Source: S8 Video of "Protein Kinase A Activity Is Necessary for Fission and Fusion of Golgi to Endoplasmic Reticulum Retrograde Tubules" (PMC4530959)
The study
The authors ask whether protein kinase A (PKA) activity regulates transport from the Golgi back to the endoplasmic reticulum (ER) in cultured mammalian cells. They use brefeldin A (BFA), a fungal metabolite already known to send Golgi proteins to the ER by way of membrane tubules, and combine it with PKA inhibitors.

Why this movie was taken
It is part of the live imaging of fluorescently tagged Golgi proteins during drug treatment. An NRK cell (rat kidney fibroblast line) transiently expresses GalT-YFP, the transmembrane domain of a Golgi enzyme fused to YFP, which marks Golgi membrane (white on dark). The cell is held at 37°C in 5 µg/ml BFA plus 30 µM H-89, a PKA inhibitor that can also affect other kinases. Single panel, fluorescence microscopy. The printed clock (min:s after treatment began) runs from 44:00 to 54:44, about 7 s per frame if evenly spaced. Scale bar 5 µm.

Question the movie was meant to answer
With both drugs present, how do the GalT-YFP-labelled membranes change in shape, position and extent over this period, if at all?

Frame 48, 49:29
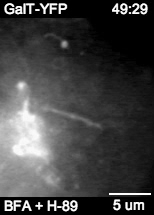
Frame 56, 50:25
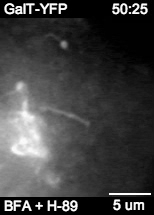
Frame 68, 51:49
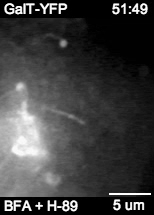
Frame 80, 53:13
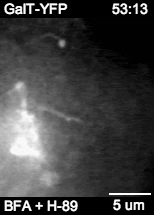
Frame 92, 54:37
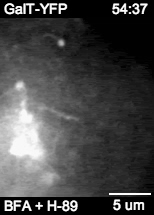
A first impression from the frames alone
Shortening is confined to the segment beyond a nearly fixed swelling. Seen: between 49:29 and 54:44 the swelling-to-tip distance falls from roughly 3 µm to just over 1 µm, while the swelling moves only about half a micrometre beyond shared drift. The outer segment also changes angle from about 52:45 as if hinged there. Inference: the swelling is held by something external, such as an ER or microtubule contact, and may mark a stalled scission or fusion site where membrane collects. If delivery to the ER is held at a late step, a long-lived, labelled contact would be its expected appearance. A membrane pearl or a trapped varicosity is an alternative. The notes record the swelling and hinge; what deserves follow-up is the division into a fixed inner and a shrinking outer segment.

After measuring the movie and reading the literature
Golgi tubule shortens beyond a stationary swelling
In one tubule of one drug-treated cell, the far end pulls back about 2.3 µm toward the Golgi while a bright swelling midway keeps its place along the tubule, a behaviour the authors already describe in words.

The cause could not be tested: this movie has no ER or microtubule marker, no electron microscopy and no washout, and the tubule's base is lost in glare. What follows is one tubule in one cell.

Brefeldin A makes the Golgi send out membrane tubules that normally deliver its contents to the endoplasmic reticulum. With a kinase inhibitor added, tubules persist, growing and withdrawing without emptying. The reader noticed that one shortens only beyond a bright mid-shaft swelling.

That is seen in the pixels. After drift correction the swelling stays within about 0.1 µm along the shaft from frames 46-50 to 88-93, while the tip withdraws 2.3 µm. Other references give 0.08 to 0.38 µm for the swelling, always far less than the tip. The kymograph shows a nearly vertical line beside a retracting tip, so sliding with the tip is refuted. The swelling was just as steady earlier, while the tip grew out.

Two parts need changing. The 'hinge' is not a swing on a fixed pivot: the swelling itself moves sideways by 0.2-0.3 µm while the tip stays on line. And membrane does not clearly collect there: outer signal falls from 5821 to 1023 while the swelling goes from 1950±47 to 1967±90. Its peak does rise somewhat, so a gain of up to about 10% remains possible.

Of five other movies, one shows a comparable event. In S7 the thin part beyond a bead vanishes by frame 17 with little bead movement, though that bead wanders about 0.7 µm overall and scission is not excluded. In S6, brefeldin A alone, a bright spot travels about 6 µm: one tubule, earlier in treatment.

Attachment of the tubule at the swelling is my best inference, at 45%. An unattached pearl on a tube that retracts from its tip is almost as good, because fixed tubules are beaded along their length and the sideways step argues against a rigid tether. A stalled fusion or scission contact has no direct support here; the paper's ER-exit-site contacts concern a tip and cut tubules.

The behaviour is already in the source paper: dilations form at a spot, and tubules 'very often' retract to and re-extend from it, citing this movie; Fig 7B shows this tubule. What is added is measurement of one example. Searches found nothing closer, but older brefeldin A imaging work was not readable. Interest is low.

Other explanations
1. Unattached pearl or varicosity on a tube that loses membrane only at its tip (about 33%). For: it predicts a stationary swelling by default, and fixed accumulated tubules are beaded along their length (S4 Fig B-C and S6 Fig C-F; Fig 1D-E). It also fits the compliant sideways step. Against: stationary in extension as well as retraction; sliding spot in S6 (one tubule, earlier time).
2. Stalled ER fusion or scission contact (about 12%). For: a tubule tip at an ER exit site (Fig 4C) and a cut tubule collapsing at a Sec13 spot after washout (Fig 8C). Against: those are a tip and cut tubules, not a mid-shaft swelling; no ER marker; no clear signal gain; no scission seen here.
3. Branch junction or crossing (about 8%). For: the paper describes branching from central sections; the shaft bends here; bulges favour junctions in retraction fibres (PMC11900186). Against: no persistent second arm resolved.
4. Drift, focus or bleaching artefact (about 2%). Against: all drift references, and no correction at all, leave the tip moving at least seven times more than the swelling, and reference bodies do not dim.

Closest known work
PMC4530959 (source, opened): the nearest; same behaviour, same movie, in words. Left as new: only measured positions, flat swelling signal and the sideways step, for one tubule. PMC11900186 (opened): retraction fibres anchored at discrete places with bulges favouring junctions; another membrane system, driven by tension, not a Golgi tubule. PMC7090928 and PMC4557341 (abstracts only): membrane tubes formed along microtubules in vitro. PMC2140213 was tried from memory as an older Golgi tubule/BFA paper and was not in the open collection, so the classic literature is untested.

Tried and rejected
A dynamic-programming ridge trace wandered past the tip and near the Golgi, so it was kept only for the kymograph; a local tracker replaced it. Swelling growth by absorbing the outer membrane: tested with integrated signal and errors, not supported beyond about 10%. Swing about a fixed hinge: rejected, the swelling itself moves sideways. First S7 length tracker hit the caption edge and the noise floor; replaced by a radial signal test that shows loss at frame 17. The S6 automatic track jumps after about frame 37, so only f20-36 is used, checked by eye. My earlier statement that the S7 bead 'hardly moves' was too strong: it moves little during the loss, but wanders about 0.7 µm over the movie.

